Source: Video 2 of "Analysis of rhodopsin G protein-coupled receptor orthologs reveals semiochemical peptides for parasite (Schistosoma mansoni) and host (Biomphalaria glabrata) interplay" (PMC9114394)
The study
The authors compare rhodopsin-type G protein-coupled receptors of the blood fluke Schistosoma mansoni, at its free-swimming miracidium stage, with those of its snail host Biomphalaria glabrata. They then test candidate ligands on the swimming of miracidia.

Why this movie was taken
It is the representative assay for synthetic FMRFamide, a neuropeptide known from the snail. The first frame is labelled "FMRFamide", as in the main text; the supplement's list instead gives Movie S2 as buccalin. About 30 miracidia in MilliQ water in a Petri dish were filmed for 1 min before and 1 min after 2 µl of test solution was added at the centre (100 µM in the matching figure; not printed in the frames seen). Single panel, inverted microscope, no stated fluorescent marker; the blue-violet spot is not explained. Recorded at 15 frames per second; no clock in the frames seen, and playback speed is unknown. The last frame has a 1 mm scale bar, which does not agree with the stated 2.5 × 1.875 mm field.

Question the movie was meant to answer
Does adding FMRFamide change how miracidia swim or how long they stay in view, and if so, how?

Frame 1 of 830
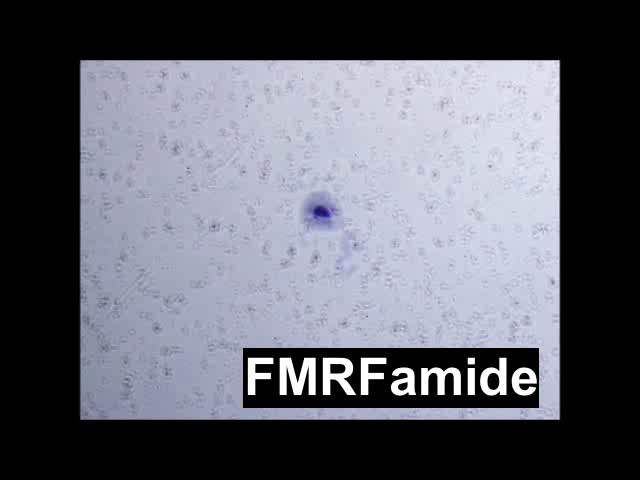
The subject is the miracidium of *Schistosoma mansoni*, a non-feeding larva that must find a *Biomphalaria* snail within hours, running on stored glycogen. Known biology: beating cilia on its epidermal plates drive it forward, while body-wall muscles under nervous control bend and steer it. Near snail-conditioned water, miracidia typically turn more and turn back, which keeps them close to the source. Sensory endings, many concentrated at the anterior end, could detect such cues, and rhodopsin-type GPCRs are candidate receptors.

The experiment asks whether FMRFamide, a peptide the snail makes, alters this behaviour. Flatworms have their own FMRFamide-like peptides, which act on nerve and muscle, so the added peptide might mimic a host cue or engage the larva's own motor signalling. More turning would lengthen stays in view; so could simple slowing, so path shape and speed must be read together.

At this moment no larva can be identified with confidence. The many scattered specks look too small and irregular for miracidia, roughly 150 µm long, and are probably particles or marks on the dish. The dense central spot is unexplained, perhaps a mark of the dish centre. With about 30 larvae in a whole dish, an empty field is plausible, and this single frame shows neither swimming nor whether peptide is present.

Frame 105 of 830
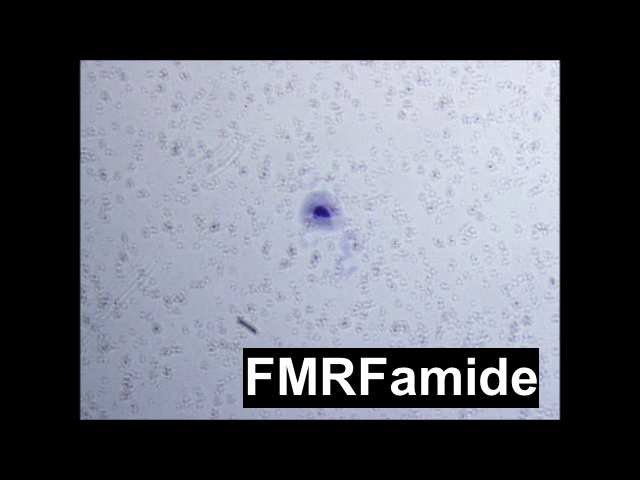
Miracidia are now cruising through the field in brief, fast visits, and most views between visits are empty. One larva crosses nearly the whole field in an almost straight line, and the slender dark body now at the lower left entered from the left side just before. Each advances about 0.9–1.1 mm in two frames, some five to six body lengths, roughly along its own axis. By the recording's 1 mm scale bar the extended body is about 180 µm long, which fits a miracidium. Cilia supply this thrust, while the body-wall muscles probably hold the body long and narrow with little bending.

These straight, rapid transits show larvae passing through rather than lingering, although the label hides part of some tracks. This may be baseline swimming; nothing here shows whether peptide has been added. The specks and central spot stay fixed, supporting the view that they are not swimming larvae.

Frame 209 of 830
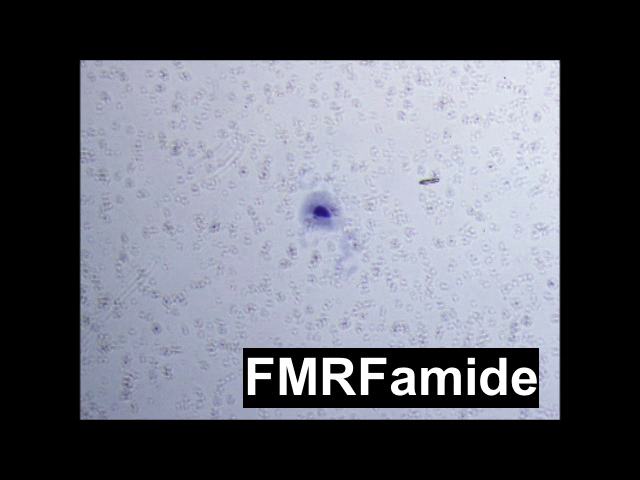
The miracidia are still passing through rather than staying. Two of them can be followed over successive positions, and each swims almost straight, covering about 0.9 mm every two frames with an extended body. The field then stays empty for roughly 60 frames before three larvae appear together; the one visible now has just entered from the right edge and heads toward the central spot.

One of the three shows ordinary steering. Its body curves, probably because body-wall muscles shorten on one side and aim the ciliary thrust, its heading swings round, and its step falls from about 0.9 mm to 0.4–0.6 mm before it leaves. Turning with brief slowing therefore belongs to the baseline repertoire and is not by itself a sign of peptide.

At 15 frames per second these steps would mean nearly 7 mm/s, far above the 1–2 mm/s known for miracidia, so playback is probably accelerated. Three larvae at once could be chance. No peptide addition is visible, so baseline swimming remains the simplest reading.

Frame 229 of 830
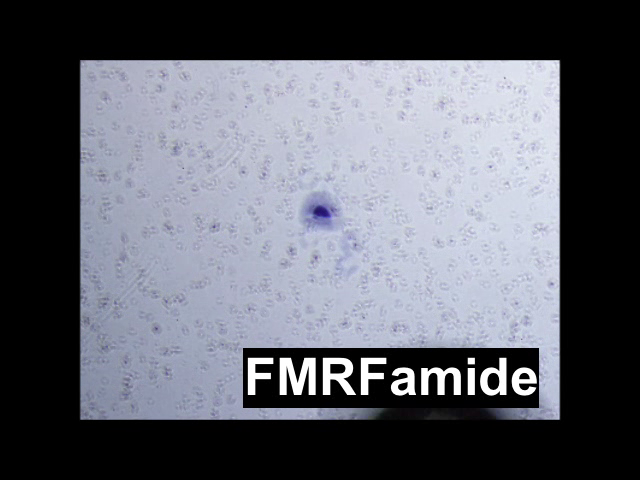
The miracidia are still crossing quickly, and this is the last clear stretch of apparent baseline before the test solution probably arrives. The larva that entered from the right swims nearly straight past the central spot to the far side in a few frames, and probably then turns along that side. A second rises from the lower edge and leaves on the left. Then the field empties, and one larva skirts the right edge. The two at the centre each cover about 0.7–1.1 mm every two frames, the same pace as before, with extended bodies and only slight bending, as sustained ciliary cruising requires. If the 228 frames so far are the stated minute before addition, that pace is about 1.5–2 mm/s, which fits normal miracidial swimming.

A large, blurred dark object now intrudes at the lower edge, probably the pipette tip. Release is not visible, so the empty field is not a peptide response. Afterwards, flow and shading could also disturb the larvae, alongside any receptor-driven change.

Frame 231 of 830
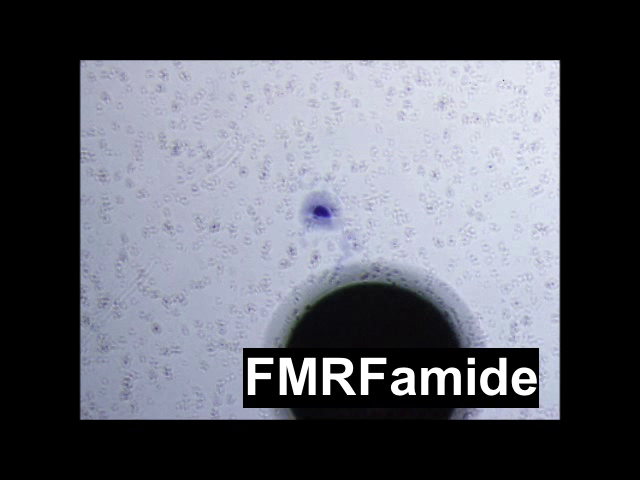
No miracidium is visible while the test solution is probably being brought in, so this interval marks the approach of the stimulus and gives no sign of a response. The object at the lower edge has advanced toward the central spot in two frames as a round, opaque disc with a paler rim, probably the pipette tip, with the rim perhaps its blurred edge or a meniscus. Release itself cannot be seen, since dissolved peptide has no contrast here.

Once released, a peptide this small (about 600 Da) would need roughly ten minutes to diffuse a millimetre. Larvae would therefore meet it within the one-minute test mainly through flow from the drop, or by swimming into it, and exposure would probably be patchy and steepest near the centre.

The specks outside the disc hold their places, so no flow is moving the floor particles yet. The disc and label may also be hiding larvae.

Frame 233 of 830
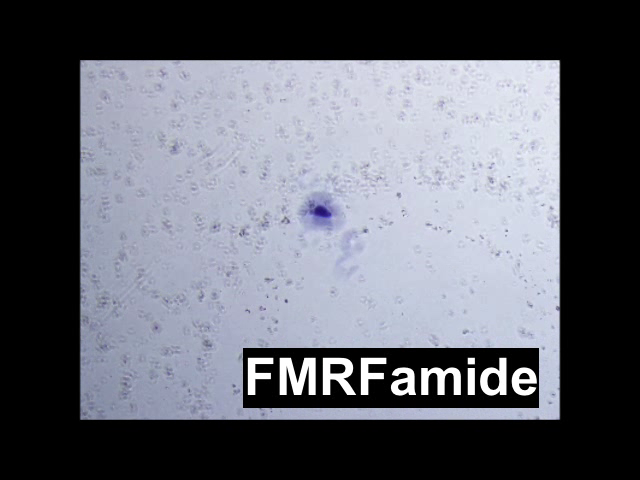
The test solution has probably just entered the water, so this interval most likely marks the start of exposure for the miracidia. The pipette tip is gone, and where it stood the loose particles have been swept from a broad patch below and to the right of the central spot, with some now gathered in ragged bands along its margin. Particles farther left and higher up largely keep their places, so the disturbance was strong but local, and many of the specks are loose enough to report flow at the floor.

Outward flow from the drop, or spreading along the water surface, probably moved them within these two frames. It would also carry peptide far faster than diffusion, leaving patchy exposure. The cleared area marks moved water, though, not peptide concentration, and tip withdrawal could have contributed.

No miracidium is visible, so there is no behavioural response to read. Larvae nearby could have been displaced too, making the first movements after addition hard to attribute to receptors.

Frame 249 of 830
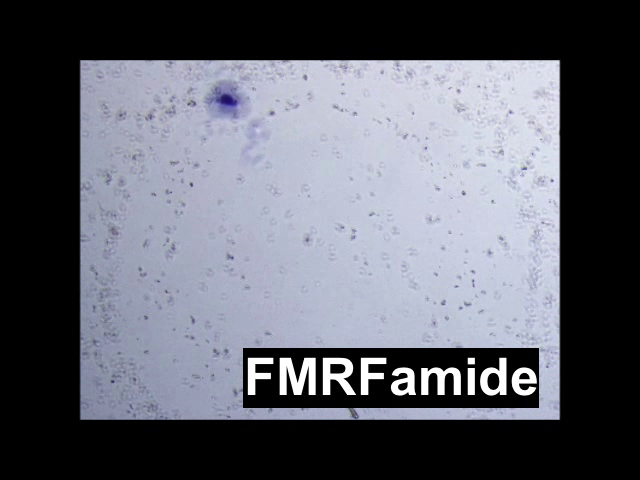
The flow at the dish floor has already died down, and the first probable miracidium since the addition is now arriving: a slender dark body, partly cut off, at the lower edge beneath the label. It was not visible five frames earlier, so ciliary swimming probably brought it in, but one position shows neither speed nor turning, and no response to the peptide can be read yet.

The particles first hold still for several frames, then they, the scratches and the dark spot all shift together up and left. That is the dish being moved, probably to centre the swept zone, not renewed flow or swimming. The spot therefore belongs to the dish. The swept zone now proves larger than I judged, a rounded clearing across most of the field, as expected if the drop pushed water outward from its middle.

The larvae will now be watched closer to the likely peptide source, but at a different place from the baseline, which weakens a direct comparison of how long they stay.

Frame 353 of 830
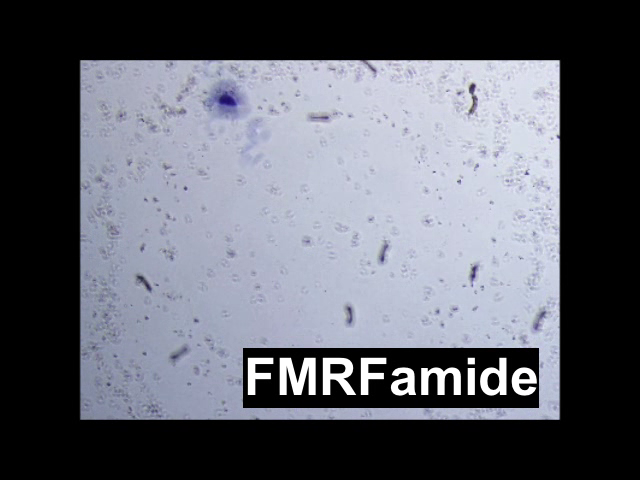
The miracidia are now building up around the site of addition. Views hold one to three at first, then rise to about eleven, with about nine now, against at most three at once before. That is about a third of the roughly 30 in the dish. The bulk flow had already died down, so it is unlikely to be carrying them in.

Their swimming has changed as well. Before addition a larva covered about 0.9 mm every two frames; where larvae can now be followed, most steps are shorter than 0.7 mm and some only 0.1–0.2 mm, and headings change from step to step. Roughly a fifth of the bodies look strongly bent or touch a neighbour, against one of 39 baseline bodies, as expected if body-wall muscles contract on one side and turn the ciliary thrust. Most remain near full length, which argues against sustained whole-body contraction.

Slowing and turning together would make larvae that arrive tend to stay. FMRFamide acting on sensory or neuromuscular receptors could cause this; in a similar assay a snail peptide lowered speed and raised turning (PMC6358113). The moved dish, an altered frame rate and the drop itself remain alternatives, and directed attraction is not excluded.

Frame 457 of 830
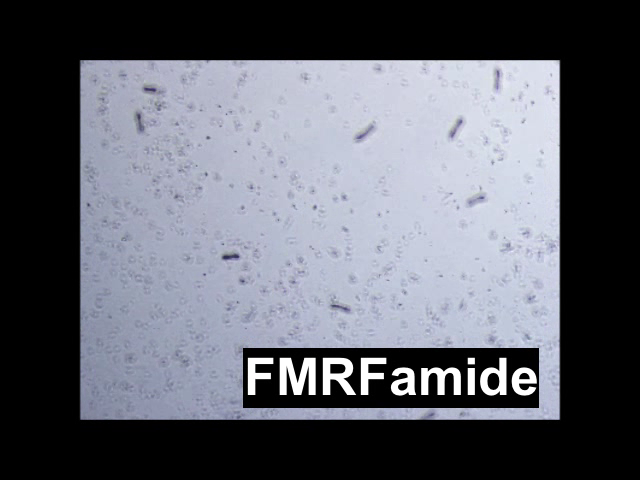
The miracidia keep the site of addition well populated: about five to twelve are in view throughout, averaging about eight, where most baseline views were empty. The highest count comes just after the interval begins, and then the number holds without a further rise. They are not stuck, since the set of positions changes almost completely between widely spaced views. Occupancy is therefore maintained by larvae that keep swimming, probably because they turn back, move more slowly or are replaced by arrivals.

Several larvae bend, consistent with one-sided muscle contraction, but most are nearly straight now, so curling is intermittent. A few look shorter, and one is briefly a compact dark body. Tilting or diving could explain this, as could brief longitudinal muscle contraction; a flatworm FMRFamide-like peptide contracts isolated schistosome muscle fibres (PMC2919380).

The spot and particles shift upward late in the interval, so the dish has been moved again, perhaps to follow the larvae. The latest counts are thus biased by the choice of view and cannot by themselves show retention near the peptide.

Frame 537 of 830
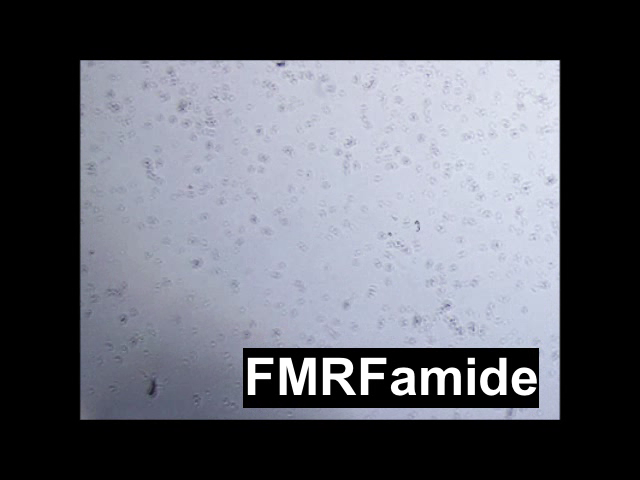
The miracidia remain concentrated around the site of addition, and the emptying at the end probably reflects where the dish is being viewed rather than a fading response. With the central spot in view or just beyond its edge, the counts run about six to seven, then about ten, close to the highest so far. As the dish moves farther away, they fall from about eight to four, and now to one clear larva plus perhaps one or two cut off at the edges. The spot and particles shift together, so this is mostly dish movement.

That patchiness suggests local gathering, as expected if larvae meeting peptide turn back more, perhaps through FMRFamide-sensitive neuromuscular receptors. But no comparable survey was made before addition, and attraction or slowing would fit as well.

Most larvae stay extended and keep changing position, so ciliary drive and coordination persist. Beside the spot, a sharp V is either one strongly bent larva or two touching, and one compact body may be contracted or tilted.

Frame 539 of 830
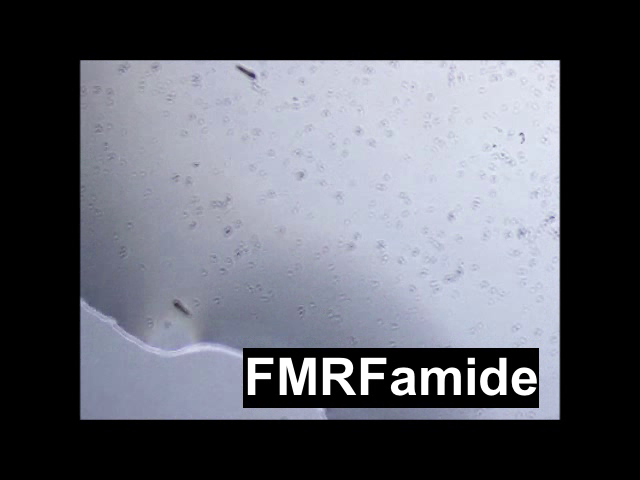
The miracidia are still swimming near what is probably the edge of their water, which adds confinement as a possible influence on where they go. As the dish moves, a bright, wavy line comes into view with no particles or larvae beyond it. Its irregular course suggests a contact line pinned on the dish floor, with the shading beside it caused by the sloping meniscus.

Two straight larvae are visible, one close to this edge. Neither matches an earlier larva's position once the particle shift is removed, so they have probably been driven there by their cilia. Their extended bodies argue against paralysis or sustained contraction here.

Larvae cannot cross such an edge and must turn or follow it, with no peptide receptor needed. The edge lies about 12 mm from the central spot, however, more than three field widths away, so turning here would not by itself hold larvae beside the addition site. No turn at the edge is seen yet.

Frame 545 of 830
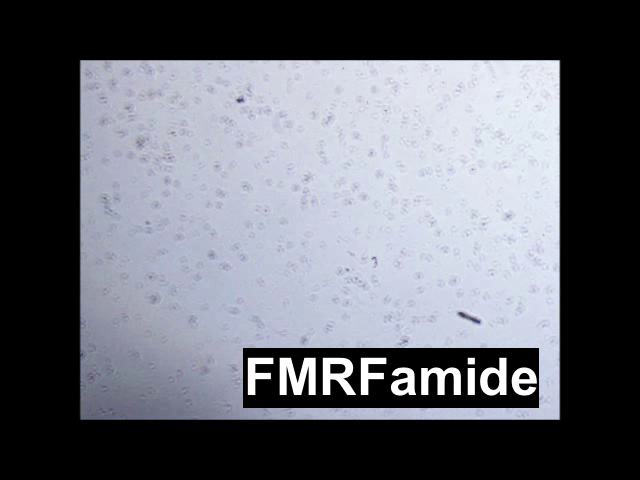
A miracidium in the outlying water is cruising almost straight and at full speed. Once the dish shift is removed, it covers about 0.8, 0.9 and 1.1 mm in successive two-frame steps, some 15 body lengths in all, moving roughly along its body axis and then veering gently. That matches the 0.7–1.1 mm steps of most larvae before addition. Its body stays extended, as expected if cilia provide steady thrust and slight muscle shortening steers it. It makes no tight turn or return, so this larva, at least, shows neither the searching pattern nor sustained contraction.

This is a useful internal control. Because baseline pace persists here, more than a centimetre from the addition site, the short steps seen there are unlikely to come from a changed frame rate; they more probably reflect local slowing.

The larva beside the edge seems to have swum obliquely away along its axis, then out of view, so proximity does not keep larvae pinned there. Peptide may be sparse here, or this larva may not have responded. As the dish moves the edge out of view, one clear larva remains, consistent with low occupancy away from the addition site.

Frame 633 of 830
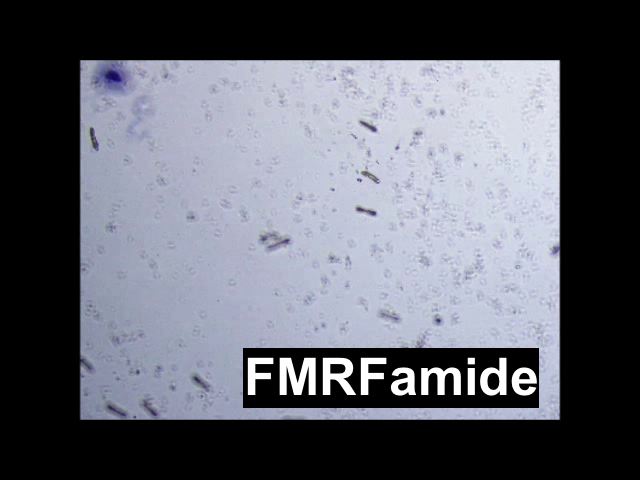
The miracidia are gathered locally around the site of addition, and slow swimming with repeated turning now appears in at least one individual there. As the dish is moved, about five to nine larvae appear in and beside the swept zone, then a few at its margin, none near the water's edge and one on the way back. With the central spot in view again there are about eleven to thirteen, over a third of the dish, against at most three near this landmark before addition.

At the margin of the swept zone one strongly curved larva stays within about a body length for at least eight frames, reorienting at nearly every step while it advances less than 0.1 mm per two frames. Soon after, a straight larva in outlying water covers about 0.85 mm in the same time, the baseline pace. The contrast suggests that one-sided muscle contraction and reduced forward travel hold larvae near the drop.

The second stretch of edge lies about 12 mm from the spot and is empty in the sampled views, which weakens confinement as an explanation. Peptide-sensitive control of muscle and cilia is plausible, but attraction, or an effect of the drop itself, would also fit. Most bodies are straight or gently bent, so sustained contraction is unlikely.

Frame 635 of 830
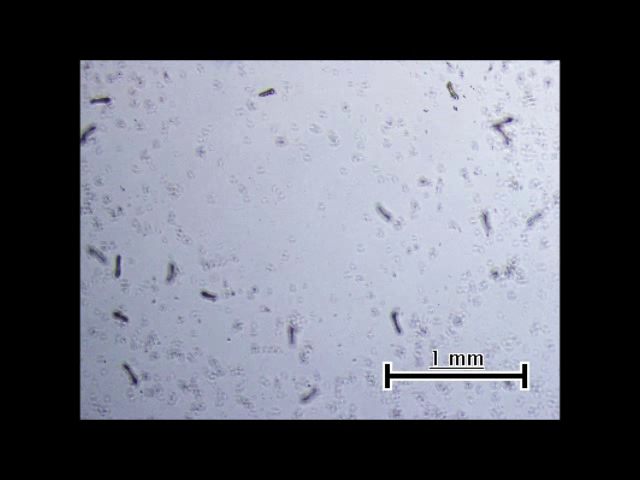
The miracidia are gathered more densely and over a wider area than any view has shown so far. About 17 or 18 are visible, more than half of the roughly 30 in the dish. This is not a sudden influx: the particles have shifted together, so the dish has moved, and the ground already in view holds about 11 or 12, as before. Most of the extra larvae occupy newly exposed water away from the central spot, so my earlier count understated the gathering.

The bodies point in mixed directions, with no common axis toward one point. That fits larvae turning back repeatedly, perhaps through peptide-sensitive control of muscle and cilia, better than steady directed swimming, though slowing would look similar. Most are straight or gently bent. A few look short, through tilt or brief contraction, and the V has two nearly full-length arms, so it is probably two larvae touching.

By the 1 mm bar, most larvae are about 150–185 µm long.

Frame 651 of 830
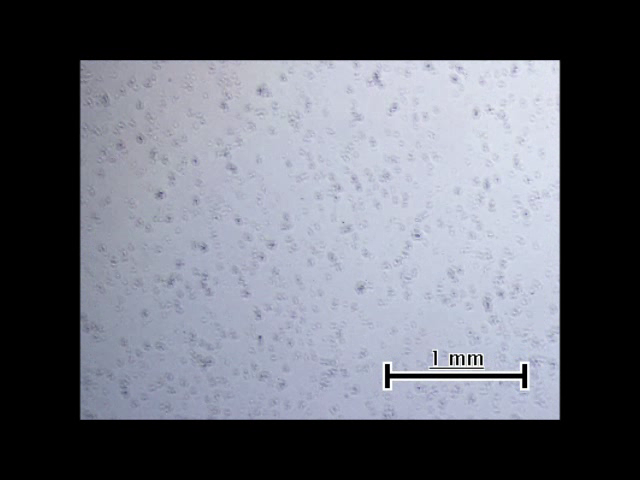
The miracidia stay gathered by constant exchange, and the gathering has a clear limit. While the dish is nearly still, roughly 14 to 17 larvae remain in view, yet almost every position changes within two or three frames. Cilia therefore keep driving them, and numbers hold because departures are balanced by returns or arrivals, as repeated turning back would produce. The V-shaped pair has also separated or moved on and another V appears elsewhere, so these are probably brief encounters between larvae.

As the dish moves, about ten larvae remain in view, mostly on the swept side of the central spot and few among the dense particles opposite. None is visible in the two particle-rich views that follow, including the current one. This match with water displaced by the drop strengthens local retention, perhaps through peptide acting on muscle or cilia. But baseline views were often empty too, and the drop itself remains uncontrolled, so the final emptiness is a change of place, not a fading response.

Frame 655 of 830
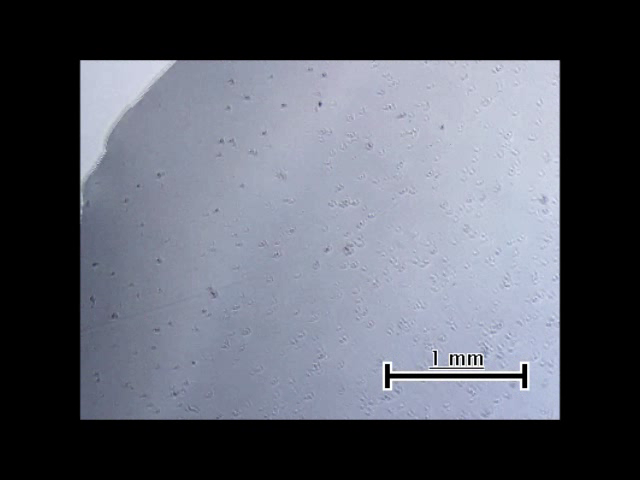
The miracidia are absent from the outskirts of their water, as expected if many are being held near the addition site. As the dish moves across particle-rich water and out to the irregular edge, none can be identified in the views available, including along the edge itself, so confinement there is not gathering them now.

Particles are also sparse beside the edge, probably because the thinning water held fewer to settle, yet no larvae occupy this clear floor. Particle-poor ground alone therefore does not attract or keep them, which ties the earlier gathering more closely to the drop, though not to FMRFamide specifically.

The evidence is limited: these are momentary views, fast swimmers can leave between them, and a shallow margin may simply hold fewer larvae. If about 17 remained near the spot, only a dozen or so would be spread elsewhere, making empty views likely anyway.

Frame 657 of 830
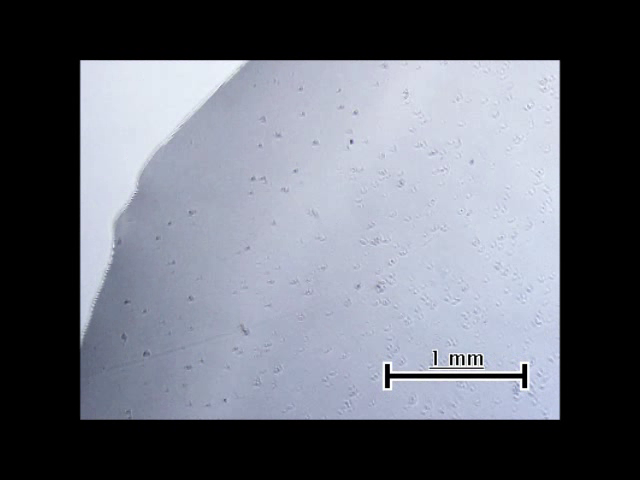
No miracidium is at the water's margin in these views, even though more of it has come into sight, so the larvae are still not gathering against this boundary. Particles much smaller than a larva stay distinct in the shaded strip beside the edge, so a miracidium there should show too. One elongated speck approaches larval size but shifts exactly with its neighbours, so it is probably debris rather than a resting larva.

The edge keeps its irregular outline and moves together with the particles in one step of the dish. This supports a contact line pinned to the floor: the water is neither spreading nor retreating here, and no flow is visible that could sweep larvae away.

The absence fits many larvae being held near the addition site, but it adds little evidence: this view largely overlaps the last one, and no comparable baseline exists for this margin.

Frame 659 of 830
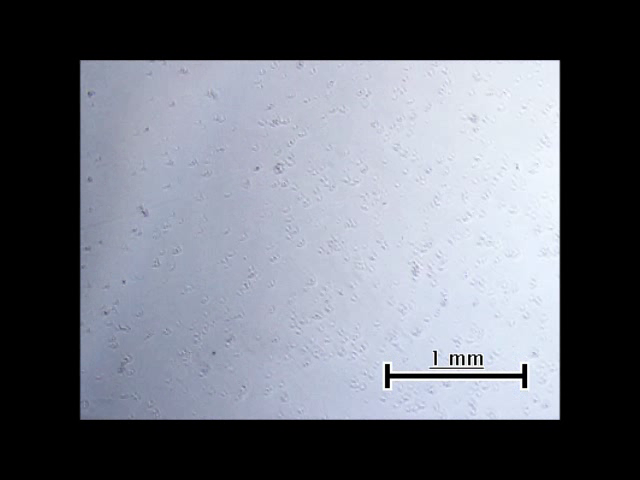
No miracidium can be identified in this stretch of water just inside the margin, so the larvae are still absent from outlying water that the drop probably did not stir. The dish has moved about 1 mm, putting the edge out of view, and nearly half of the ground seen now is new. It carries only densely settled particles, with no swept patch or ragged bands like those left by the drop, so bulk flow probably brought little peptide here. That fits larvae turning back or slowing nearer the addition site, perhaps through peptide-sensitive control of cilia and muscle.

The elongated speck near larval size again shifts exactly with its neighbours, which confirms it is not a swimming larva.

Empty views like this were also common before addition, so this one cannot separate retention from ordinary sparseness. A stronger test would be finding the larvae still gathered if the view returns to the central spot.

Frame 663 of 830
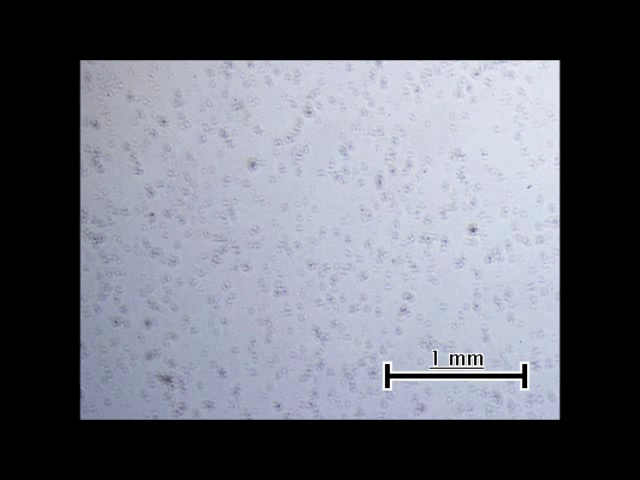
The miracidia are still absent as the survey moves back from the margin toward the addition site, so the empty zone is wider than the shallow edge alone. No larva can be identified in either new view, about 7 mm and then 4–5 mm from the central spot. The particles settle more thickly here, as expected under deeper water, and show no swept clearing, so the drop's flow probably did not scour this floor. One ragged clump approaches larval length but lacks a smooth, tapered body and is probably debris. The particles look slightly defocused, which could make a larva fainter but should not hide one.

The edge has now been met in three places, each about 12 mm from the spot, so the water is probably a shallow pool some 24 mm across. By the scale bar, each view covers about 9 mm², and 30 evenly spread larvae would average about 0.6 per view. The baseline views at the spot averaged about 0.4, close to an even spread. Emptiness here is therefore weak evidence, but the earlier 17 near the addition site is striking and fits retention by turning or slowing there. It still cannot separate FMRFamide from an effect of the drop.

